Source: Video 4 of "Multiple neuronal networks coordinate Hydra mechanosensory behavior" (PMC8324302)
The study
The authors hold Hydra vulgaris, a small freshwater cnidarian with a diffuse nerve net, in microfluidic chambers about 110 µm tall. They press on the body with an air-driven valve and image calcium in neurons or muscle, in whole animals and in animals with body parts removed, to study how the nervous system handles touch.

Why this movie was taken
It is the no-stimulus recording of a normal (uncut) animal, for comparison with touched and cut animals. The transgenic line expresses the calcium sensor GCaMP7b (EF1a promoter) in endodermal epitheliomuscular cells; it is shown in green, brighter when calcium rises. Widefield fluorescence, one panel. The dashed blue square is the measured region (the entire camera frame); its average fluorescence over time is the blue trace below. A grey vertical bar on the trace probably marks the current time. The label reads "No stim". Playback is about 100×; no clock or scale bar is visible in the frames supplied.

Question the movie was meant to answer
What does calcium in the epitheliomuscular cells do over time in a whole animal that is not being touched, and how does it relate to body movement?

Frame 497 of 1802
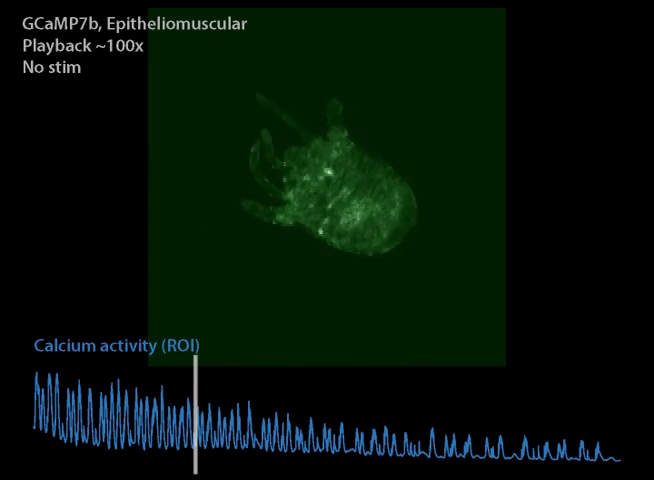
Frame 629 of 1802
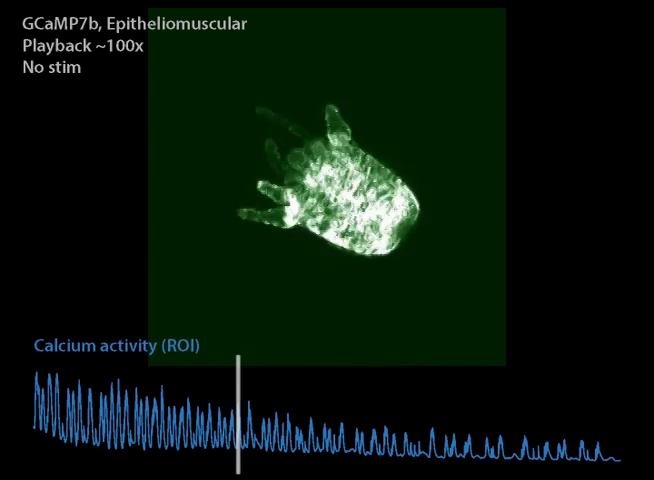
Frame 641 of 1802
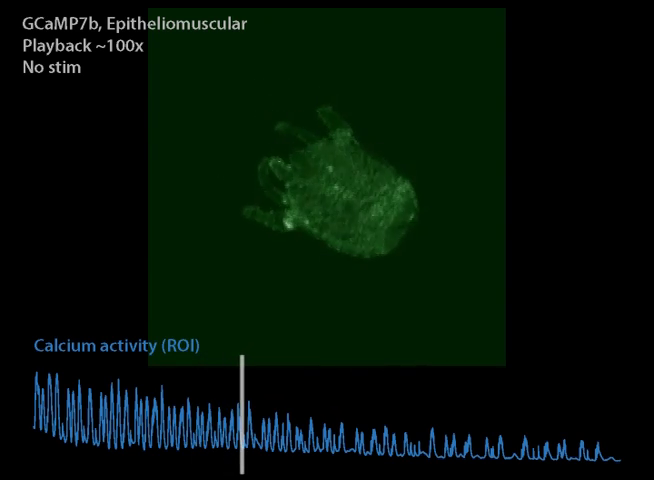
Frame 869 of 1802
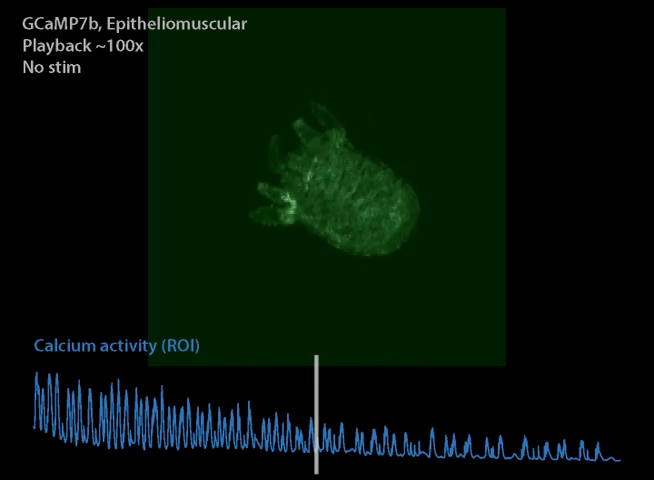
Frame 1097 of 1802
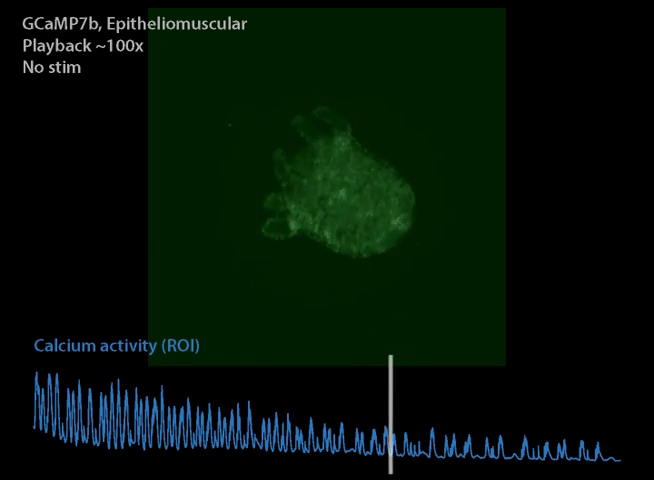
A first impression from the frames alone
Endodermal calcium rises on a slim, extended column before shortening, suggesting two phases within one pulse. Seen: a foot patch and then wide column glow appear while the column is slim and tentacles are long, and shortening follows a few frames later. At frame 206 the foot end is intense on a narrow column. Established: endodermal fibres narrow the tube and ectodermal fibres shorten it; other work ties contraction bursts to calcium in both layers. Inference: some pulses may begin as an endoderm-led squeeze or elongation programme that hands over to contraction, rather than co-activation of both layers. At roughly 3 s per frame the order is only coarsely resolved.

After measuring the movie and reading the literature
Foot calcium sometimes rises before Hydra shortens
In about 6 to 9 of 66 calcium peaks of one untouched Hydra, calcium in the inner muscle layer near the foot was already up while the body was still getting longer and thinner, and in most of these the body was shorter and wider one sample (about 13 s) later; a test for active squeezing failed, so the first seconds of an ordinary contraction burst are the likelier cause.

First, what failed. If the endoderm squeezed the column before shortening, the foot end should narrow more than it does by passive re-extension. In the main movie it did not: 1 of 17-18 foot-led rises fell in the extreme 2.5% of quiet narrowing at all four fixed thresholds (p about 0.36), and foot-led steps narrowed less than quiet steps. A brightness-normalised outline gave 2 of 19 (p = 0.08). In Video 5 the answer depended on the outline: significant for two, absent for three. Tests that would settle it, 16 Hz frames and ectodermal calcium, cannot be run here.

What is seen stands, for a minority. Of about 66 peaks, 17-18 showed a foot-led rise beforehand, and in 6-9 of these the body was still lengthening and thinning; in 5-7 of those the next sample was wider and shorter. Frames 885-897, 205, 569 and 1265 show it to the eye. Frame 105, named by the first reader, was already shortening. Video 5, another whole animal, gave 6-8 of 14-16, only 2-3 outside stimulation. The footless animal had no foot-led rise, and headless and bisected animals no clear slim phase, on few events.

The ordinary account fits. Hydra stretches out between bursts, so it is longest just before the next one. In the paper only 16.9% of unstimulated contractions, scored from neurons, are single pulses; the rest are trains with pulses about 2 s apart. Samples here are 13 s apart. One taken early in a train would show calcium up on a body that has yet to shorten, whichever layer fired first. The foot is the brightest region but not measurably the earliest. That shortening lags calcium mechanically is inference.

Two things resist: weak foot patches lasting two samples at 885-889 and 1385-1389 (two cases, seen by eye), and Fig 2 supp 3, where body length rises with calcium in pressed GCaMP animals but not the GFP animal. The authors attribute length changes there to the stimulus.

The paper states co-activation of both layers and, in the passages and figures opened, does not relate spontaneous shape to regional calcium. The nearest paper opened, Wang et al. 2020, describes the elongation-contraction cycle and leaves two-layer imaging to future work. Szymanski and Yuste 2019 is unchecked. What remains new is a count in two animals, with the two-phase mechanism untested and its one prediction unmet in this movie.

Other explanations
1. Endoderm-led squeeze before shortening: ~12%. Needs narrowing beyond passive thinning; this came out against it. Foot-led steps in the extreme 2.5% of flat steps: Video 4, 1 of 17-18 at all four fixed thresholds (p = 0.35-0.37), 2 of 19 normalised (p = 0.08). Video 5, 6 of 16 normalised (p = 2e-6) and 4 of 16 at the lowest fixed threshold (p = 6e-4), but 1 of 14-15 at the other three (p = 0.30-0.32). The normalised outline itself shrinks as the body brightens, so it is the less trustworthy. For it: 569 and 1265 by eye, and the evoked lengthening in Fig 2 supp 3.
2. Separate weak endodermal event during elongation, unconnected with the burst: ~7%. For: patches at 557-561 some 25-50 s before a peak. Against: 74% (Video 4) and 88% (Video 5) of foot-led rises are followed by >5 px shortening in one step.
3. Optical, display or segmentation artefact: ~3%. For: saturation, brightness-dependent outline. Against: several-fold rises; GFP control shows little change.

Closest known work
PMC7452734 (Wang et al., eNeuro 2020; passages opened). Same: spontaneous elongation-contraction cycle, width at the end of elongation, calcium imaging of endodermal and ectodermal muscle in Hydra, layers with distinct functions that can become co-active in sustained contractions (citing Szymanski and Yuste 2019). Different: no foot-weighted endodermal rise on a still-slimming body in the passages read; two-colour imaging of both layers is named as future work.
PMC8324302 (source, opened): co-activation stated; evoked length rise plotted.
Left as new: only the count of foot-weighted calcium rises while the body is still slimming (6-9 of 66 peaks, one animal; similar in a second). Szymanski and Yuste 2019 did not come up in the search and is unchecked; it may already show this. PMC8144215 and PMC11452936 seen as search entries only.

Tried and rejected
Against the squeeze: average narrowing at calcium onset is less than in quiet steps (all thresholds in Video 4 and in Video 5); regression ties foot-calcium rise to widening and shortening; excess-narrowing tail test fails in Video 4 and in Video 5 depends on outline; foot-led steps do not reach a new width minimum more often than flat steps in Video 4 (10 of 19 against 59%; 8 of 18 against 62% fixed) and barely in Video 5 (9 of 16 against 43%).
Against foot-first timing: no lead in fraction of rise.
In its favour: foot-led p = 0.046 for width step against flat steps, but in the direction of less narrowing.
Early outline with fractional widths discarded, biased by tentacle bases; a check returned nothing; unkept frames cannot be viewed. Stimulation cannot be ruled out for most Video 5 cases.

